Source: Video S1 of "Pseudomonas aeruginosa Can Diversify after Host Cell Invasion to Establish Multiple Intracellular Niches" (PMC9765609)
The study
The authors infect cultured human epithelial cells with P. aeruginosa carrying fluorescent gene-expression reporters, and use live imaging to study the bacteria inside the cells and how they respond to antibiotics.

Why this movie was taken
It follows bacteria reporting type III secretion system (T3SS) expression under different antibiotic doses. Human corneal epithelial cells (hTCEpi) were infected with wild-type PAO1F carrying T3SS-GFP (exoS promoter) at an MOI of 10. At 3 h, amikacin (200 µg/mL, does not enter host cells) was added to all to kill extracellular bacteria, alone or with ofloxacin, which enters host cells. Six panels: top, no ofloxacin, 0.25 and 0.5 µg/mL; bottom, 1, 2 and 4 µg/mL (1 to 16× MIC). Green, GFP-expressing bacteria; blue, Hoechst (nuclei); red, propidium iodide (dead host cells); grey, transmitted light (DIC). Wide-field, one image per hour, 4 to 24 h postinfection; no clock printed. Scale bars 20 µm.

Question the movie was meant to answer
How do the T3SS-reporting bacteria and the host cells change over time at each ofloxacin concentration?

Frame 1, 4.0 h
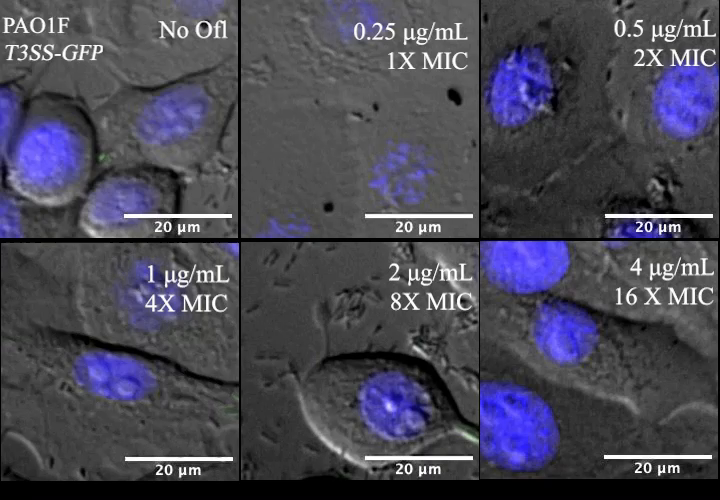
Corneal epithelial cells have been exposed to *P. aeruginosa* for four hours, including one hour with amikacin, which kills bacteria outside the cells but spares those that have entered. From other work, invading bacteria begin in vacuoles, and some switch on the T3SS, a needle that injects effectors into the host. One effector, ExoS, helps bacteria leave the vacuole and multiply in the cytoplasm, while also disabling host defences and delaying lytic death. The exoS-promoter GFP therefore marks bacteria running this program; T3SS-off bacteria, probably including many in vacuoles, carry no signal. Ofloxacin enters host cells and blocks bacterial DNA gyrase and topoisomerase IV, so the dose series asks how much drug restrains the T3SS-expressing population inside, and whether that spares the host.

At this point the host cells are still intact: Hoechst outlines their nuclei and none takes up propidium iodide, so their membranes still exclude the dye. T3SS reporting is barely detectable, with only a faint speck between cells without ofloxacin and weak signal at a cell margin at 2 µg/mL. Unlabelled rods lie outside the cell at 2 µg/mL, probably amikacin-killed or dying. With no established intracellular population visible at any dose, differences between panels cannot yet be credited to ofloxacin.

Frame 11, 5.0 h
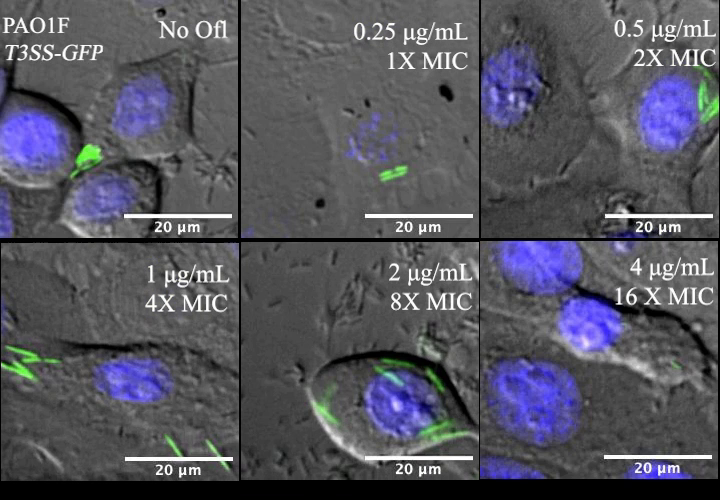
Bacteria associated with the host cells have now switched on the exoS promoter. Within an hour, bright T3SS-GFP rods appear in every panel up to 2 µg/mL, while 4 µg/mL shows only a small, weak speck in the elongated cell. After two hours of amikacin, bacteria still making GFP are probably sheltered inside cells. Many were likely there, but unlabelled, at 4 h, since so many lighting up at once suggests induction and GFP maturation more than division.

Ofloxacin at 8× MIC does not prevent this reporting: separate rods surround the nucleus at 2 µg/mL, a spread consistent with the cytoplasm. Gyrase inhibition stops replication before it silences transcription and translation, so GFP shows expression, not growth. Without ofloxacin, the faint speck has become a dense cluster, perhaps a growing microcolony. The weak signal at 4 µg/mL could reflect drug action or few invaders in this field. No nucleus takes up propidium iodide, so host membranes remain intact.

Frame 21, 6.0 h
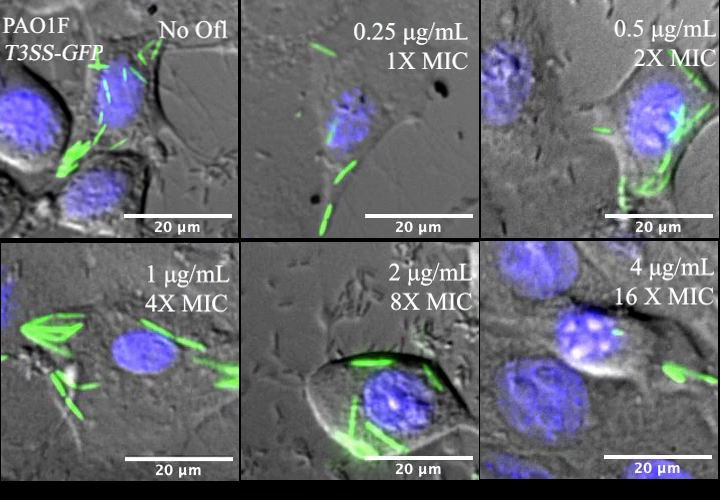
T3SS-expressing bacteria are now increasing and spreading through host cells, and ofloxacin has not yet stopped this at any dose. Without the drug, the dense cluster persists while separate rods appear around and across the neighbouring cell's nucleus (above or below it, as wide-field cannot tell). This fits cytoplasmic spread, with division and further reporter induction both probably contributing. At 0.25 and 0.5 µg/mL, rods likewise extend along the host cell's margins and processes.

At 1 and 2 µg/mL, signal has also grown, but many rods look longer than the untreated ones. Gyrase damage probably triggers the SOS response, which blocks septation while the cell keeps growing; rods lying end to end could mimic this. At 4 µg/mL, bright rods now occupy the elongated cell's process, so the weak signal at 5 h does not indicate lasting suppression of reporting. No host nucleus takes up propidium iodide, so these occupied cells keep intact membranes.

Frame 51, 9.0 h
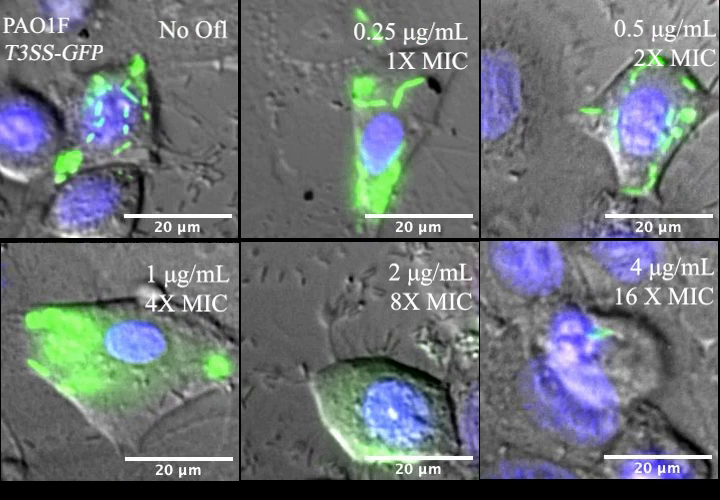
The intracellular bacteria now diverge with dose. Without ofloxacin and at 0.25 µg/mL, T3SS-expressing rods keep multiplying: they crowd around the untreated nucleus, while at 1× MIC a few rods become dense masses packing both ends of a narrowed host cell. At 0.5 µg/mL, rods show little increase after 7 h, and rounded bodies lie beside the nucleus.

At 1 and 2 µg/mL, bacteria are probably lysing. At 1 µg/mL, long rods swell at 7 h, then give way by 8 h to diffuse GFP and round bodies; at 2 µg/mL, a weak haze fills the host from 7 h as rods vanish stepwise. In biofilms, ciprofloxacin makes rods turn round and burst through a RecA-dependent, pyocin-linked endolysin (PMC4834629), a plausible cause here. Propidium iodide is still excluded and the GFP retained, so these host membranes hold.

At 4 µg/mL, a rod in the process spans about 15 µm at 7 h, against 4-5 µm for untreated rods at 6 h, so septation is probably blocked there too, unless two lie end to end. It is gone by 8 h, when the host has retracted and ballooned, its small nucleus sliding over a larger neighbouring one. No haze follows, so this loss is not shown to be lysis. A short reporting body stays beside the nucleus, whose chromatin is clumped. The injury, perhaps effector-driven blebbing or early apoptosis, has not admitted propidium iodide.

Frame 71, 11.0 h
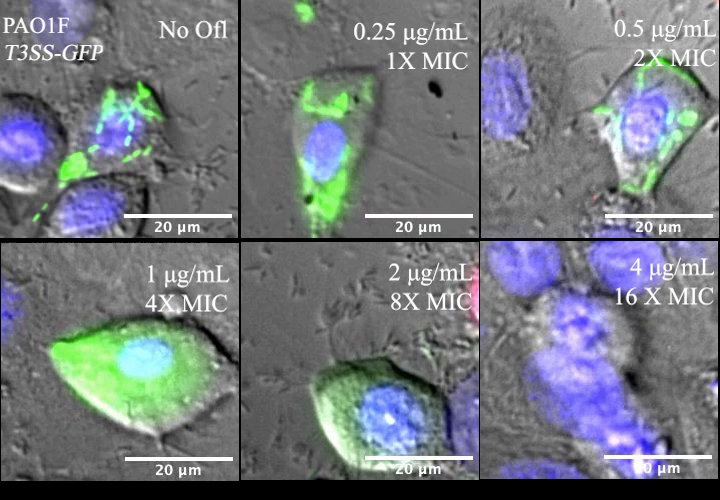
Dying bacteria at 1 µg/mL have now released nearly all their GFP into a living host cell. The swollen bodies and last rods seen at 9 h dissolve by 10-11 h into a smooth signal that fills the cytoplasm and overlaps the nucleus. Free GFP is small enough to pass nuclear pores, though wide-field could also superimpose cytoplasmic signal. This strengthens the lysis reading and suggests the bacteria were cytosolic, since vacuoles would have confined the GFP. The host still excludes propidium iodide, as does the hazy cell at 2 µg/mL, whose last bright bacterial patch dissolves by 11 h.

At 4 µg/mL, the GFP-positive body beside the small nucleus fades almost to nothing, and the ballooned cytoplasm draws in around that nucleus as it separates from the larger one. The infected cell is thus compact rather than recovered. Another cell's clumped chromatin comes to lie against the large nucleus. At 2 µg/mL, the first propidium iodide-positive cell appears beside the hazy one at 10 h, showing that drug does not guarantee host survival; a cell at that edge carried a faint GFP haze at 7 h, so it may have been infected too.

Without ofloxacin and at 0.25 and 0.5 µg/mL, discrete T3SS-expressing bacteria persist with little clear net increase, still inside intact hosts.

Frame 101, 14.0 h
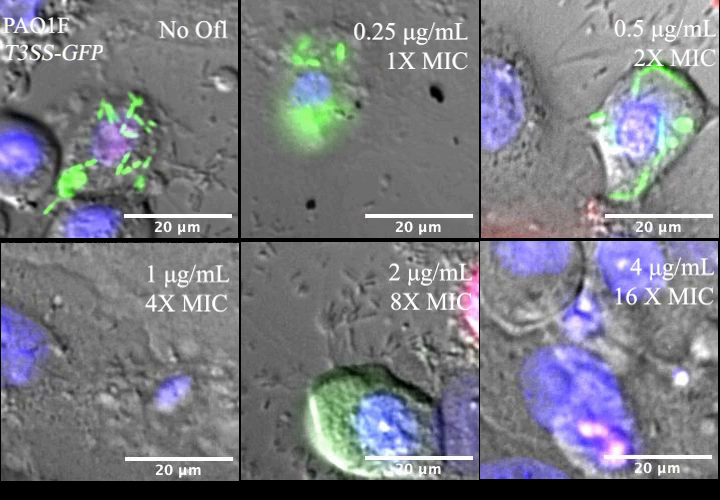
Host cells are now failing both with and without ofloxacin. Without drug, the cytoplasm flattens and the shrunken nucleus takes up propidium iodide by 14 h, while T3SS-expressing rods stay discrete around it. The permeabilised membrane should now admit amikacin, but retained GFP cannot show whether the bacteria are viable. At 0.25 µg/mL, the host retracts and loses its outline as its nucleus pales; it may be dying or detaching, which would also blur the bacterial masses.

At 1 µg/mL, the GFP-filled cell rounds by 12 h, and by 13 h the whole cell and its GFP are gone. Either it ruptured, releasing free GFP at once, or the rounded cell detached. A small body of condensed DNA, about 7 by 4 µm, now lies amid debris there. It could be the host's collapsed nucleus or a fragment left behind; its lack of propidium iodide argues somewhat against an open, ruptured cell. Either way, bacterial lysis did not keep this host in place, perhaps because effectors or released bacterial products had already harmed it.

At 4 µg/mL, the small infected cell's nucleus shrinks and condenses by 14 h beside the larger, intact one. From 12 h, propidium iodide marks bodies at the margin of that large nucleus, where another cell's clumped chromatin had arrived, suggesting dead-cell fragments. The hosts at 0.5 and 2 µg/mL remain intact.

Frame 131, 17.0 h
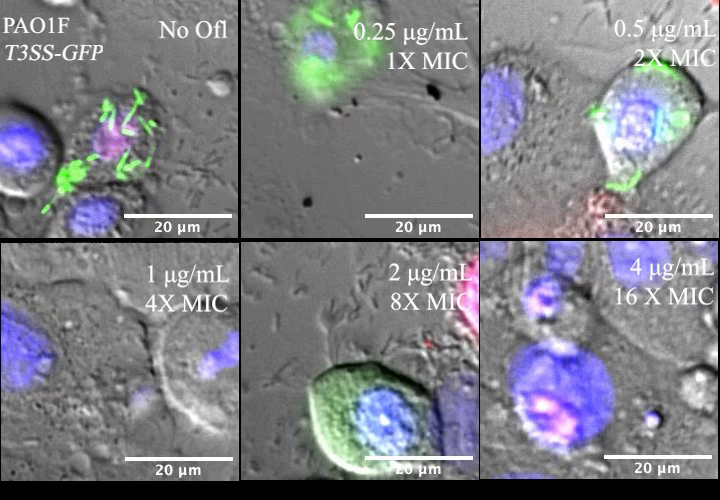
Host fates now separate from bacterial fates. Without ofloxacin, T3SS-GFP rods hold nearly the same places around the propidium iodide-positive nucleus, so growth and spread have stalled. In this infection model, amikacin kills bacteria once the host membrane leaks (PMC8853526), which may explain the standstill here, although the signal had already stopped increasing by about 10 h and retained GFP does not prove viability. At 0.25 µg/mL, the bacteria-laden host shifts back and forth, probably rounded and loosely attached, but its nucleus excludes dye, so it had not clearly died by 14 h. At 0.5 µg/mL, signal along the host's margin gradually shortens while the cell stays intact, consistent with slow bacterial loss.

At 2 µg/mL, released GFP remains inside a stable host: bacterial lysis need not quickly kill the cell. At 1 µg/mL, one faint reporting rod appears at 16 h and is gone by 17 h, and the condensed DNA dims at 17 h as a rounded neighbour arrives, perhaps only out of focus.

At 4 µg/mL, the small collapsed nucleus becomes propidium iodide-positive by 16-17 h, confirming death. Other stained remains shift across the large nucleus, perhaps carried on, or engulfed by, a living neighbour.

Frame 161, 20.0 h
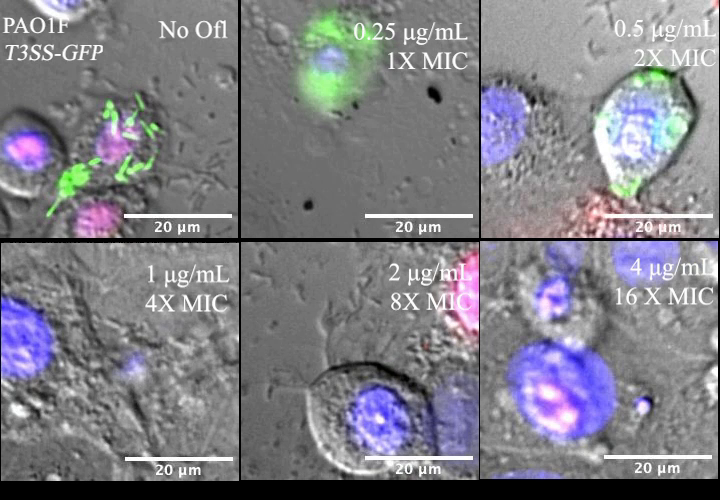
Host membranes now fail late and out of step with the bacteria. At 2 µg/mL, the host held released GFP for about twelve hours, from 7 h, then lost it between 19 and 20 h. So abrupt a loss fits leakage through a ruptured membrane better than gradual proteolysis. The cell outline remains and its nucleus still lacks propidium iodide, so dye accumulation may lag behind GFP loss.

Without ofloxacin, two neighbours become propidium iodide-positive, one from 18 h and the other by 19 h, while the T3SS-GFP rods barely move. These neighbours show no clear reporting bacteria of their own, so T3SS-off bacteria or products from the dead cell may be responsible.

At 0.5 µg/mL, the host stays dye-free but rounds up, its marginal rods blurring into shrinking patches while a weak GFP haze builds over its nucleus. Bacteria are probably now lysing slowly here too, although rounding also thickens the cell and blurs the rods. At 0.25 µg/mL, bacterial masses persist in a dye-excluding cell.

At 1 µg/mL, the rounded neighbour with compact chromatin at 17 h, possibly mitotic, is gone by 18 h, leaving flat cytoplasm. The 4 µg/mL field is essentially unchanged.

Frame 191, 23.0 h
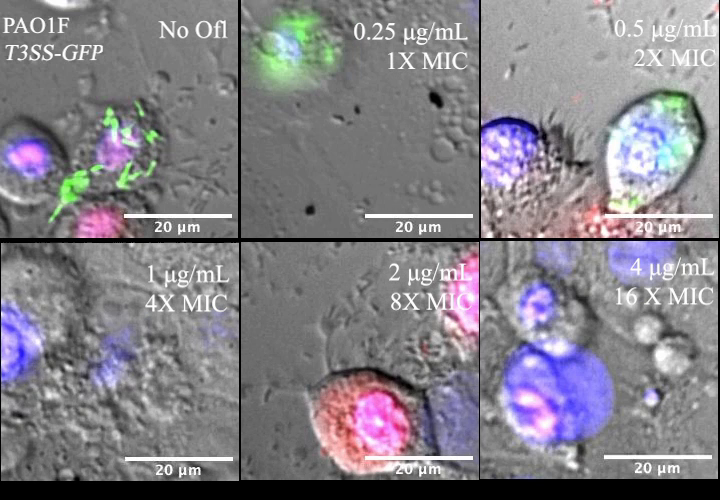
The host at 2 µg/mL has now died, confirming that its abrupt GFP loss was membrane failure. Propidium iodide tints its nucleus at 21 h, then stains it strongly by 22 h along with the cytoplasm, where the dye probably binds RNA. Dye accumulation thus trailed GFP loss by one to two hours. No reporting rods return, so the drug cleared the visible T3SS-GFP population without ultimately saving this cell.

At 0.5 µg/mL, the infected host still excludes dye and keeps bacterial patches at both ends and beside its nucleus, within a persisting GFP haze; bright signal now covers less than half the area it did at 9 h. Its neighbour contracts by 23 h, leaving spiky processes that look like retraction fibres. At 0.25 µg/mL, the dye-excluding host shifts again, its bacterial masses still visible but dimmer and blurred.

Without ofloxacin, rods stay fixed among dead hosts but their signal keeps dwindling, consistent with arrested growth and slow GFP loss or bleaching. At 4 µg/mL, stained remains shift slightly over the large nucleus, whose own chromatin looks smooth and dye-free, supporting a living cell beneath or around them. At 1 µg/mL, the condensed DNA breaks into several pieces, with no GFP returning.

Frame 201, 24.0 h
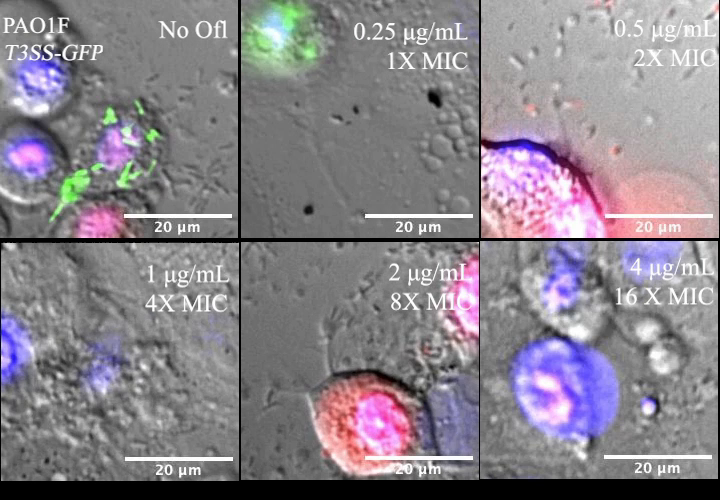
At 0.5 µg/mL, the infected host abruptly leaves its attachment site between 23 and 24 h, along with its remaining T3SS-GFP. It may have detached, been drawn into the contracting cell mass, or died: a blurred, propidium iodide-positive body now lies nearby, but its identity is unclear. The GFP loss therefore cannot be read as drug clearance. The neighbouring mass rounds up further and stains strongly for propidium iodide, so membranes there have failed.

Without ofloxacin, a rounded, dye-excluding cell moves in beside the dead hosts while the rods stay fixed. At 0.25 µg/mL, bacterial masses persist in a shifting host that excludes dye. The 2 µg/mL host remains dead, and no GFP returns at 1, 2 or 4 µg/mL.

In these fields, discrete T3SS-reporting bacteria at 4× MIC and above were essentially gone by about 11 h, apart from one faint rod seen once at 1 µg/mL. Even so, the 2 µg/mL host and the small 4 µg/mL cell died and the 1 µg/mL host was lost. GFP-negative survivors cannot be excluded, and one field per dose cannot establish survival rates.

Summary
Some *P. aeruginosa* inside corneal epithelial cells switch on the T3SS, whose effectors are known from other work to aid vacuole escape and cytoplasmic growth. Amikacin acts outside intact cells, while ofloxacin follows bacteria in. Reporting was barely detectable at 4 h, then spread through hosts by 5-6 h at every dose, so ofloxacin did not prevent expression. Without drug and at 0.25 µg/mL, reporting bacteria increased until about 10 h. At 1 and 2 µg/mL, rods looked elongated at 6 h, and by 7-11 h their GFP had spread through the host cytoplasm, probably after lysis. At 4 µg/mL, a rod about 15 µm long appeared at 7 h, and reporting faded out by about 11 h without a visible haze. At 0.5 µg/mL, signal shrank slowly and a weak haze built from about 16 h.

Host injury followed its own timing. The untreated host admitted propidium iodide by 14 h; its bacteria, no longer increasing, then stayed fixed, perhaps because amikacin entered. The 1 µg/mL host rounded at 12 h and was gone by 13 h, ruptured or detached. A small 4 µg/mL cell died by 16-17 h. The 2 µg/mL host lost its GFP by 20 h and stained strongly by 22 h.

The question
The movie answers this partly. T3SS-reporting bacteria persisted to 24 h without ofloxacin and at 0.25 µg/mL, though dimming (compare 6, 14 and 24 h). At 0.5 µg/mL their signal had more than halved by 23 h, then the host left the field, so clearance there is unresolved. Discrete reporting rods disappeared at 1, 2 and 4 µg/mL by about 11 h; only one faint rod was seen later, at 1 µg/mL at 16 h. Host survival did not rise with dose: the 2 and 4 µg/mL cells died and the 1 µg/mL host was lost after bacterial rods disappeared, whereas the 0.25 µg/mL host still excluded dye at 24 h. Elsewhere, a much higher ofloxacin dose reduced death of cells infected with an effector-null mutant (PMC8853526), so these single fields may not represent the population. The study's cdrA-reporter movie keeps a small signal to 24 h even at 4 µg/mL, so loss of T3SS-GFP does not mean all bacteria are gone; retained GFP does not prove survival either. No uninfected drug control is shown.

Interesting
1. Bacteria at 1 and 2 µg/mL seem to lengthen, swell and release GFP into the host cytosol. This could be SOS filamentation followed by pyocin-linked lysis, known from ciprofloxacin-treated biofilms (PMC4834629). I am fairly confident of lysis, less so of its mechanism. Test *recA* and *lys* mutants with an SOS reporter and faster imaging.

2. The 2 µg/mL host held released GFP for about twelve hours before failing, so bacterial lysis need not kill at once. Earlier effector damage, or LPS sensed by caspase-4, which drives death of these cells when infected with T3SS mutants (PMC10597407), could cause delayed death. The sequence is clear in one cell; the cause is speculative. Compare effector mutants, caspase-4 knockouts and uninfected, drug-treated cells.

3. At 4 µg/mL, propidium iodide-positive remains lie at the edge of, then over, a large, smooth nucleus from 12 to 24 h, possibly dead-cell material engulfed by a living neighbour. My confidence is low, because wide-field cannot separate inside from above. Confocal stacks with membrane and phagosome markers, with and without blocking phosphatidylserine recognition, would test this.

